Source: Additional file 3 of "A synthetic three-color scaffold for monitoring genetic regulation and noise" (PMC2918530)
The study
The authors build one low-copy plasmid carrying three fluorescent reporter genes (cfp, yfp, rfp), each with its own promoter, and use single-cell microscopy of Escherichia coli to characterise the reporters and study cell-to-cell fluctuations in gene expression.

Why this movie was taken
It is a time-lapse of a microcolony of wild-type MG1655 carrying plasmid pZS2-123, on an agarose pad of minimal medium with arabinose at 32°C. No IPTG or aTc is mentioned. The yfp promoter can be repressed by LacI, present at low natural levels; the cfp promoter responds to TetR, which this strain lacks. Only the yellow and cyan channels are shown; the rfp channel is left out. Going by the paper's matching figure, green is YFP and blue is CFP, apparently overlaid on grey phase contrast. Single panel. Images were taken every 10 min, probably one per movie frame; no clock is printed. The white scale bar's length is not stated.

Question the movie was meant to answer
How do YFP and CFP levels vary between cells and over time as a microcolony grows, and how do the two compare within the same cells?

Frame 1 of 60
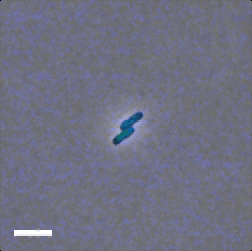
Each *E. coli* cell here carries a few copies of a plasmid on which separate promoters drive CFP and YFP. With no TetR in this strain, nothing specific blocks the cfp promoter, so CFP should be made continuously. The yfp promoter can be shut by LacI, which wild-type cells hold at only about ten tetramers. Without IPTG, YFP should therefore come mostly from brief escapes, when the operator happens to be free and a few transcripts yield a burst of protein. Fluorescent proteins like these are usually stable in *E. coli*, so their concentration falls mainly by dilution as cells grow and by partitioning at division. Fluctuations in plasmid copy number, ribosomes or growth should move both reporters together, whereas promoter-specific events such as LacI unbinding should move YFP alone. The growing colony will let us separate these.

The colony starts as two short rods touching end to side, slightly slipped past each other, probably sisters from a recent division. Both contain CFP at similar levels, as expected of an unrepressed promoter. YFP already differs: one cell has a stronger signal around its middle, while its neighbour is dominated by CFP. That fits a recent burst or unequal inheritance, but a single frame cannot tell which, and the patchiness within the cell may be pixel noise, since free YFP diffuses through the cytoplasm quickly.

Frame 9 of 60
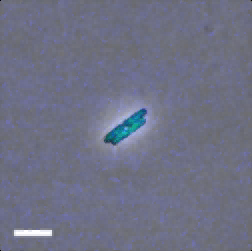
Both cells are growing and making both reporters faster than growth dilutes them, YFP most visibly. Over about 80 min, the pair's area increases roughly 1.7-fold, so a stable protein whose synthesis had stopped would have become fainter. Instead, YFP brightens by about 1.4-fold and CFP by about 1.2-fold. YFP gains on CFP first in the cell that began with more, by frame 4, and then in its neighbour by frame 5.

A rise in both cells and both reporters makes a single YFP burst or unequal inheritance too narrow an explanation. The companion yellow and red movie follows the same colony, and there RFP more than doubles over these frames. Part of the rise is therefore probably a general adjustment to the fresh pad, with LacI leakage at several plasmid copies a possible extra for YFP. Light from the neighbour once the rods lie side by side could add a little.

The rods have also slid from end-to-side contact into side-by-side alignment, probably as elongation and adhesion push them past each other. A pale spot between them at mid-length may be a gap opening at a constriction, but no division is clearly resolved.

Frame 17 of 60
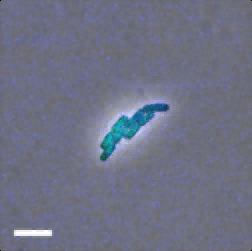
The two founders have divided, and their daughters are now diverging in reporter balance. The pale spot noted earlier was indeed a division gap: it widens by frame 10, separating two side-by-side pairs that slide out of line by frame 12. About an hour after the first gap, new gaps open midway along both pairs, suggesting another round of division, although not every septum is resolved. Growing cells then push one another into a staggered, curved chain.

YFP no longer rises everywhere. The cell at one tip becomes CFP-dominated from about frame 13, while cells toward the other end keep more YFP. If each founder left one daughter in each pair, as the side-by-side layout implies, this tip cell's sister lies in the YFP-richer pair. Sisters begin with nearly the same protein concentrations, so the split probably arose after division. Extra CFP is not the cause: the tip cell's CFP is no higher than its neighbours', while its YFP is about a quarter or more below theirs. Its RFP is also low in the companion movie. Synthesis has therefore probably dropped for YFP, by LacI re-silencing or by something that also acts on the rfp promoter, while growth diluted the existing protein.

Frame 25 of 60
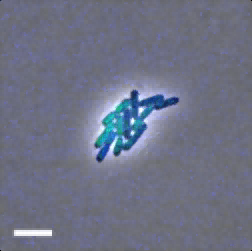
The colony is buckling from a chain into a two-dimensional cluster, while some lineages let YFP fall relative to CFP. Elongating cells confined end to end push against one another, so daughters pivot at their new poles: one swings out of the chain by frame 20, a gap opens beside it, and growing neighbours fill most of that gap by frame 24.

The CFP-dominated tip cell elongates, then separates by frame 24 into two daughters that both keep its low YFP-to-CFP balance, as expected if stable proteins are shared at division. At the opposite end, the YFP-rich tip cell also becomes CFP-dominated by frames 24-25, right beside cells that stay YFP-rich. Local nutrients are therefore an unlikely cause.

In that second cell YFP falls by roughly a third to a half within about 40 min, while CFP shows no sustained rise. Since the colony doubles in about 100 min, dilution alone should remove only about a quarter; YFP synthesis has probably stopped or nearly so, with the excess within the error for one small cell. LacI rebinding is the obvious candidate.

The cells along the outer flank next to it behave differently: they hold about twice the typical YFP and also about a quarter more CFP, an early sign of variation that both reporters share.

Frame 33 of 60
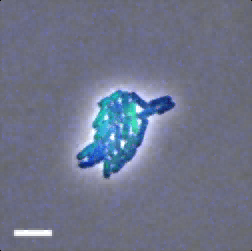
One lineage now switches YFP on more strongly while close neighbours stay CFP-dominated. In the cell lying along the gap beside the far CFP-rich branch, YFP climbs from about frame 29 and is strongest by frame 33, along an elongated cell or two unresolved daughters. Growth alone would dilute a stable protein, so YFP synthesis must have risen. Because the balance shifts toward YFP, LacI probably released the promoter; a plasmid copy-number increase should lift CFP as well.

The far-branch cells slide side by side by frame 28, then appear as four cells by frame 32, with the inner two splayed apart. All keep YFP low, extending the inheritance seen earlier. The opposite CFP-dominated lineage looks brighter in CFP than this branch, suggesting that similar ratios can hide different CFP levels, although phase shading weakens that comparison.

Meanwhile, growing cells pack the centre more tightly, and the upright cell is gradually enclosed as its neighbours grow around it.

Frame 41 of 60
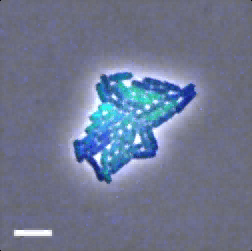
The YFP-high lineage is passing its state to descendants while still making YFP. By frame 36 it bends at a junction between two daughters, resolving the earlier ambiguity. Its YFP is highest around frames 34-36, and its progeny form two YFP-rich groups by frames 40-41 that are only about 10-20% dimmer. Dilution alone would have removed about a third over that hour, so synthesis has probably slowed without returning to the silent level. CFP in these cells stays typical of the colony.

Along the opposite flank, cells that already had more of both reporters strengthen further between frames 36 and 41, reaching about twice the colony's typical YFP and a third more CFP. LacI release alone would not raise CFP, so a shared cause, perhaps higher plasmid copy number, is likely. Because YFP is raised more than CFP, a promoter-specific contribution probably adds to it. The nearby CFP-dominated lineage stays YFP-poor, again arguing against a local nutrient effect.

Growth pressure also folds the colony: cells along one edge hinge outward at a division junction around a gap, while a CFP-rich daughter swings across the notch beside its lineage.

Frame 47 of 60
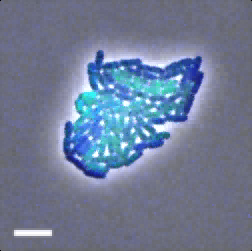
The colony is still growing, enlarging nearly 1.5-fold in an hour, and its two expression states behave differently. The flank cells high in both reporters stay bright through frame 47 as neighbouring growth pushes them into a rounded lobe. If they are growing like their neighbours, dilution should have dimmed them, so they are probably still making both proteins quickly, supporting a shared cause such as raised plasmid copy number. Slow growth could also retain protein, and these frames cannot exclude it.

Of the two YFP-rich groups, the one along the colony's outer side fades toward its neighbours, while the inner group spreads over more area and stays distinct. Dilution with little new synthesis could explain the outer group. The inner group dims far less than dilution predicts, so related cells must differ in how much YFP they still make.

Growing cells close the hinged gap by frame 42. At the two outer corners of the YFP-rich lobe, margin cells swing outward by frames 43-45, probably because pressure from behind is unopposed there. The swung CFP-rich daughter lies along the margin by about frame 44, still low in YFP, and the far CFP-rich branch buckles outward by frames 46-47.

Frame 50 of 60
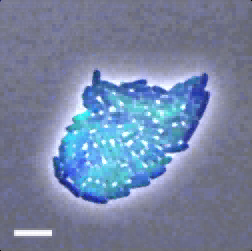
The cells are converting growth into a more compact colony, while the inner YFP-rich group slowly loses contrast. Area rises by about a fifth to a quarter in 30 min, close to the earlier pace, so nutrients are probably not yet limiting. Elongating neighbours close the small gap beside the far CFP-rich branch by frame 48 and narrow the notch between the two main lobes through frame 50. The two cells that had swung outward at the lobe's corners still point away from the colony, and a margin cell between them tilts outward by frame 49.

The inner group breaks into smaller YFP-rich patches among CFP-dominated cells. Its average YFP falls by only about a tenth, and the coarser image in frame 50 exaggerates the blending; dilution alone would remove nearly a fifth. YFP synthesis has therefore slipped somewhat below dilution but has not stopped.

The flank lobe flattens, and cells high in both reporters now lie along the margin with a dimmer cell between them. Unequal dilution or neighbours pushing in could explain this. Their persistence still favours a shared cause. Near the opposite tip, cells inside the rounded end become a second broad YFP-rich area by frame 49, directly beside the CFP-dominated cluster. The far branch stays YFP-poor.

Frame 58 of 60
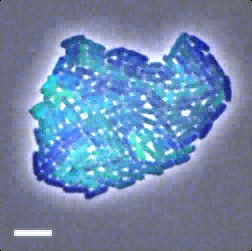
The colony keeps growing at its earlier pace while new, local YFP fluctuations arise. Its area increases about 1.7-fold in 80 min, so most cells are probably not nutrient-limited. Beside the now nearly closed notch, a small YFP-rich patch appears from frame 51, is nearly twice as bright in YFP as typical cells by frame 53, and then covers more side-by-side cells through frame 58. CFP there stays ordinary. Growth would dilute old protein, so YFP synthesis must have risen, and close neighbours that stay CFP-dominated again point away from the surroundings. LacI release is a likely cause, but RFP is also raised in this patch in the companion movie, so the change may reach both promoters. Its cells may descend from an earlier YFP-rich group, but packing hides the ancestry.

The flank lineage stays bright, but its inner cells shift toward YFP from about frame 53 as their CFP excess shrinks while YFP holds. Shared variation alone cannot explain that, so a promoter-specific change probably adds to it. The CFP-dominated cluster near the opposite tip persists, beside the broad YFP-rich area, which also grows.

Neighbours grow up against one of the outward-pointing corner cells, forming a peak by frame 53 and a broad cap of margin-aligned cells by frame 57. Margin cells look darker partly because of phase contrast.

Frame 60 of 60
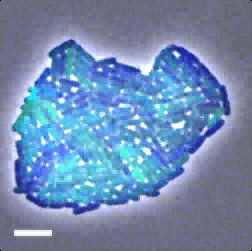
The colony ends the movie still growing at about its earlier pace, with area up by roughly an eighth in 20 min, and both sources of reporter variation still visible. The YFP-rich patch in the interior resolves by frame 59 into two bright blocks separated by a small gap, probably where its cells have divided. Both stay bright through frame 60, so YFP synthesis is probably still keeping up with dilution.

On the flank, the inner YFP-shifted cells widen into a band of parallel rods, while a cell at the edge remains bright in both reporters. This fits a change that spares the cfp promoter, on top of shared variation; LacI release is one candidate. The CFP-dominated cluster still abuts cells high in both reporters, so neighbours in similar surroundings keep different states.

Growing cells narrow the outer notch and align along the far lobe's margin, smoothing it. Overall, CFP persists throughout the colony with modest differences, while YFP varies about two and a half times more strongly from place to place. Scarce LacI could cause this, but in the companion movie RFP is high and low in nearly the same places as YFP, so the main fluctuation probably acts on both of those promoters. Ancestry in the packed interior remains inferred.

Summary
Each *E. coli* cell makes CFP from an unrepressed promoter and YFP from one that scarce LacI can shut. Growth dilutes both proteins, so levels reflect synthesis, dilution and inheritance. At 10 min per frame, two touching rods grow into a packed colony over about 9.8 h. Area doubles roughly every 100 min, with no obvious slowing.

Both reporters rise in both founders by frame 9 (80 min), YFP more than CFP. By frame 17 (160 min), one tip cell has become CFP-dominated because its YFP is low, and its descendants stay so to the end. By frame 25 (240 min), one flank is high in YFP and moderately high in CFP; it strengthens over frames 36-41 (350-400 min) and stays bright. A separate lineage raises YFP alone around frames 29-36 (280-350 min), then its descendants dim slowly, less than dilution alone predicts. A new interior YFP patch appears at frame 51 (500 min), spreads and stays bright to frame 60 (590 min). Meanwhile, elongating cells buckle the initial chain, close gaps and fill a two-dimensional sheet. LacI release, re-silencing and plasmid copy-number changes are inferred.

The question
The movie answers much of it. Both reporters vary, but YFP much more: in the colony interior its relative spread between cell-sized areas is about 0.35-0.45 from frame 33 on, against 0.16-0.18 for CFP. The two are positively but only loosely related (correlation about 0.3-0.5). They part at frame 17 (tip cell losing YFP), frame 33 (YFP rise at ordinary CFP) and frame 60 (YFP-rich blocks among CFP-dominated neighbours). They are raised together on the flank (frames 25-60), though YFP by about two-fold and CFP by only a quarter to two-fifths. Both shared and promoter-specific variation therefore appear present. The authors' companion yellow and red movie shows the same colony, and there YFP and RFP follow each other closely (correlation about 0.7-0.9). Much of the YFP variation is therefore not private to the yfp promoter. These are display values, not protein counts: scaling and light from packed neighbours affect them, and areas are not tracked cells. Segmented, background-corrected single-cell traces would be needed for true noise values.

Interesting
1. Related cells keep YFP states for hours (low tip lineage, frames 13-60; high lineage, frames 29-50). Inherited stable protein is not enough for the high lineage: from its peak to frame 47 its inner group loses under a fifth of its YFP, where dilution alone would remove over half. Synthesis itself probably stays raised. I am fairly confident of this, less so of later ancestry. Lineage tracking with a fast-degrading YFP, with and without IPTG, would test whether LacI occupancy persists.

2. YFP and RFP vary together while CFP largely does not. If the rfp promoter also carries a LacI site, shared LacI would explain it; otherwise a factor such as cAMP-CRP acting on both is possible. My confidence in the pattern is high, in either cause low. Repeating with IPTG or in a *lacI* mutant would separate them.

3. Flank cells carry more of all three reporters for at least 6 h (frames 25-60), beside CFP-dominated cells. Inherited high plasmid copy number is plausible, but it should raise every reporter in proportion, and CFP rises least. My confidence is moderate. Measuring plasmid foci and growth rate in the same cells, with chromosomal reporters as comparison, would test this.

4. Many margin cells lie along the colony edge by frame 60, after two corner cells swung outward (frames 43-45) and neighbours grew up around them (frames 52-57). Growth pressure, friction with the pad and adhesion probably turn them. I am confident of the alignment, less so of the cause. Varying agarose stiffness or using adhesin mutants, while tracking cell angles, would test it.

